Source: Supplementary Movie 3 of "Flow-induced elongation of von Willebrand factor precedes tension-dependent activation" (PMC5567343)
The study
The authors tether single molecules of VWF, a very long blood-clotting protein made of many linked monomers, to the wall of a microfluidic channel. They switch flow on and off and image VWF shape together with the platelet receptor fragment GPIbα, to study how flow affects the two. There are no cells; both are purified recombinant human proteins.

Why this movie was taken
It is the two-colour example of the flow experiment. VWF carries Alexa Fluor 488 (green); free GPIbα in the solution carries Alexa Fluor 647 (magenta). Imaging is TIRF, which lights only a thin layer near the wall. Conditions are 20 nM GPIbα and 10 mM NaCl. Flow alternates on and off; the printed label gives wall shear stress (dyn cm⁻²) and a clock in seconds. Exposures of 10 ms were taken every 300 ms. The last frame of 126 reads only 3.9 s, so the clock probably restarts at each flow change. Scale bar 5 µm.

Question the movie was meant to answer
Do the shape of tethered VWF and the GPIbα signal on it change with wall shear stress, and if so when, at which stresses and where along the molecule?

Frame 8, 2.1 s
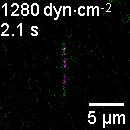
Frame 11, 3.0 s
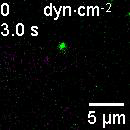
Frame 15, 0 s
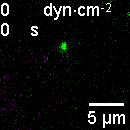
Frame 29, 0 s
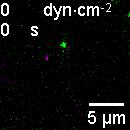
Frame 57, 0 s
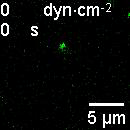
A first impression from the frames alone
The bare free-end segment lengthens as stress falls, roughly as expected if A1 needs a fixed tension. The frames show GPIbα stopping short of the free tip while VWF label continues. From the notes, the bare length is about 0.5 µm late in the 1280 pull, 1.5 at 960, 2 at 720, 640 and 480, and 2-3 at 320. Established polymer mechanics says tension at a point is the summed drag on all chain downstream of it. If A1 switches at one tension, stress times bare length should be roughly constant. The product spans about 640-1440 dyn/cm² µm over a fourfold range of stress, with no clear trend. The same rule predicts a bare length close to the whole chain at 240 and longer than the chain at 160 and 80, where no sustained binding is seen. One molecule could therefore yield its own A1 activation threshold. Drag per length is not uniform, because the free end is coiled and may sit higher above the wall, so this is only a rough test.

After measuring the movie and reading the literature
Weaker flow leaves more VWF tip receptor-free
On one clotting-protein chain pulled by flow, the free-end stretch that binds no platelet receptor tends to get longer as the flow is made weaker, which fits the source paper's own idea that binding needs a certain pull but does not prove one fixed threshold.

VWF anchored at one end in flow carries tension that grows from zero at the free tip to a maximum at the tether, because each point holds against the drag on everything downstream. If A1 switches on at a set tension, slower flow should leave a longer unbound tip. The first reader proposed that this one chain shows it.

I averaged six flow frames per stress, subtracted side background and removed the green bleed into magenta. The unbound tip is real: over the last micrometre at 960, 720 and 480, GPIbα is zero within error, while upstream rows are strongly positive. A boundary can be measured at 6 of 9 stresses. Bare length rises from about 0.7 µm at 1280 to 1.6 at 960, 1.9-2.4 from 720 to 480, and about 2.7 at 320, where binding is weak and mostly in one frame. At 240 binding is not measurable, so the claimed range ends too low. Steps from 720 to 480 are unordered, 1280 varies between frames, and 640 binds oddly little.

Is a fixed tension the cause? The strictest test does not show it: predicting each held-out stress, tension beats a fixed bare length in only 3 of 6 stresses. With a free amplitude per stress, counting downstream VWF gives no gain, and counting downstream length a modest one. Without 1280 the boundary moves less than inversely with stress. In favour, a single tension curve fits all nine stresses about twice as well as the fixed-tip rival in explained variance, but mostly because weak pulls do not bind. Shuffled stress labels rarely do as well (2-3 of 100), and a threshold from four strong pulls places onset between 240 and 320, as seen. On the paper's drag scale that threshold is roughly 9-16 pN, near its 13.7 pN; this conversion is inference.

A coiled tip hiding A1 is not enough alone, since the dense tether blob binds and the extended chain at 240 does not, but it may contribute. Stress only falls in this movie, so time order is not excluded. Height above the wall was not measured.

The source paper already confines binding to upstream regions above a threshold tension, shown across many chains, and draws it in Fig. 4b. Supplementary Fig. 3b displays the shrinking bare tip, yet shows binding at 240 and strong binding at 320, unlike this movie; I could not explain why. The other two movies lack a receptor channel. Only a within-molecule boundary plot is unprinted, and one molecule cannot establish it.

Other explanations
1. The free end is a coil that hides A1, or a roughly fixed bare tip plus a stress gate on the amount bound (~17%). For: the tip is bright at 480-960; bright downstream ends are common (Supplementary Fig. 2); a fixed length predicts boundary position as well at 3 of 6 stresses. Against: the dense tether blob binds; the dim, extended upstream chain at 240 does not; density alone has R2 0.10.

2. TIRF height, tip dimmer in the receptor channel (~3%). For: no height correction by the authors. Against: the tip is bright in green, whose evanescent field should fade at least as fast (established optics), and its GPIbα is zero, not reduced. Height itself is unmeasured.

3. Time order, bleaching or loss of A1 activity, since stress only falls here (~4%). Against: 480 binds more than 720 or 640 before it. Supplementary Fig. 3b is laid out in ascending order, but its acquisition order is not stated, so order is not excluded.

4. Threshold or compression artefact (~1%). The shared-amplitude ranking holds at all 9 bleed and tip settings.

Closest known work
Nearest: PMC5567343 (opened; the source paper). Same mechanism, experiment and, in S3b, images of the bare tip at several stresses. What is left as new is only a boundary-versus-stress measurement in one molecule.

PMC6403890 (opened): simulated grafted chains; tension highest at the graft, falling along the chain. No receptor.

PMC9084892 (opened): restates tension highest at the tether and zero downstream, A1 half-activated at ~20 pN. No new boundary imaging.

PMC8060278 (opened): force unfolds the A1 autoinhibitory module in tweezers. No position along a chain.

PMC9175105 and PMC13171254: search hits, not opened.

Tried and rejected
Fixed fraction and local VWF density as organising variables: clearly worse. Fixed bare length: worse over all nine stresses with a shared amplitude, but not rejected on boundary position alone. A 1/stress law: not established, slope -0.42 without 1280. A boundary at 240: detected edges were noise. The two other movies as repeats: no receptor channel.

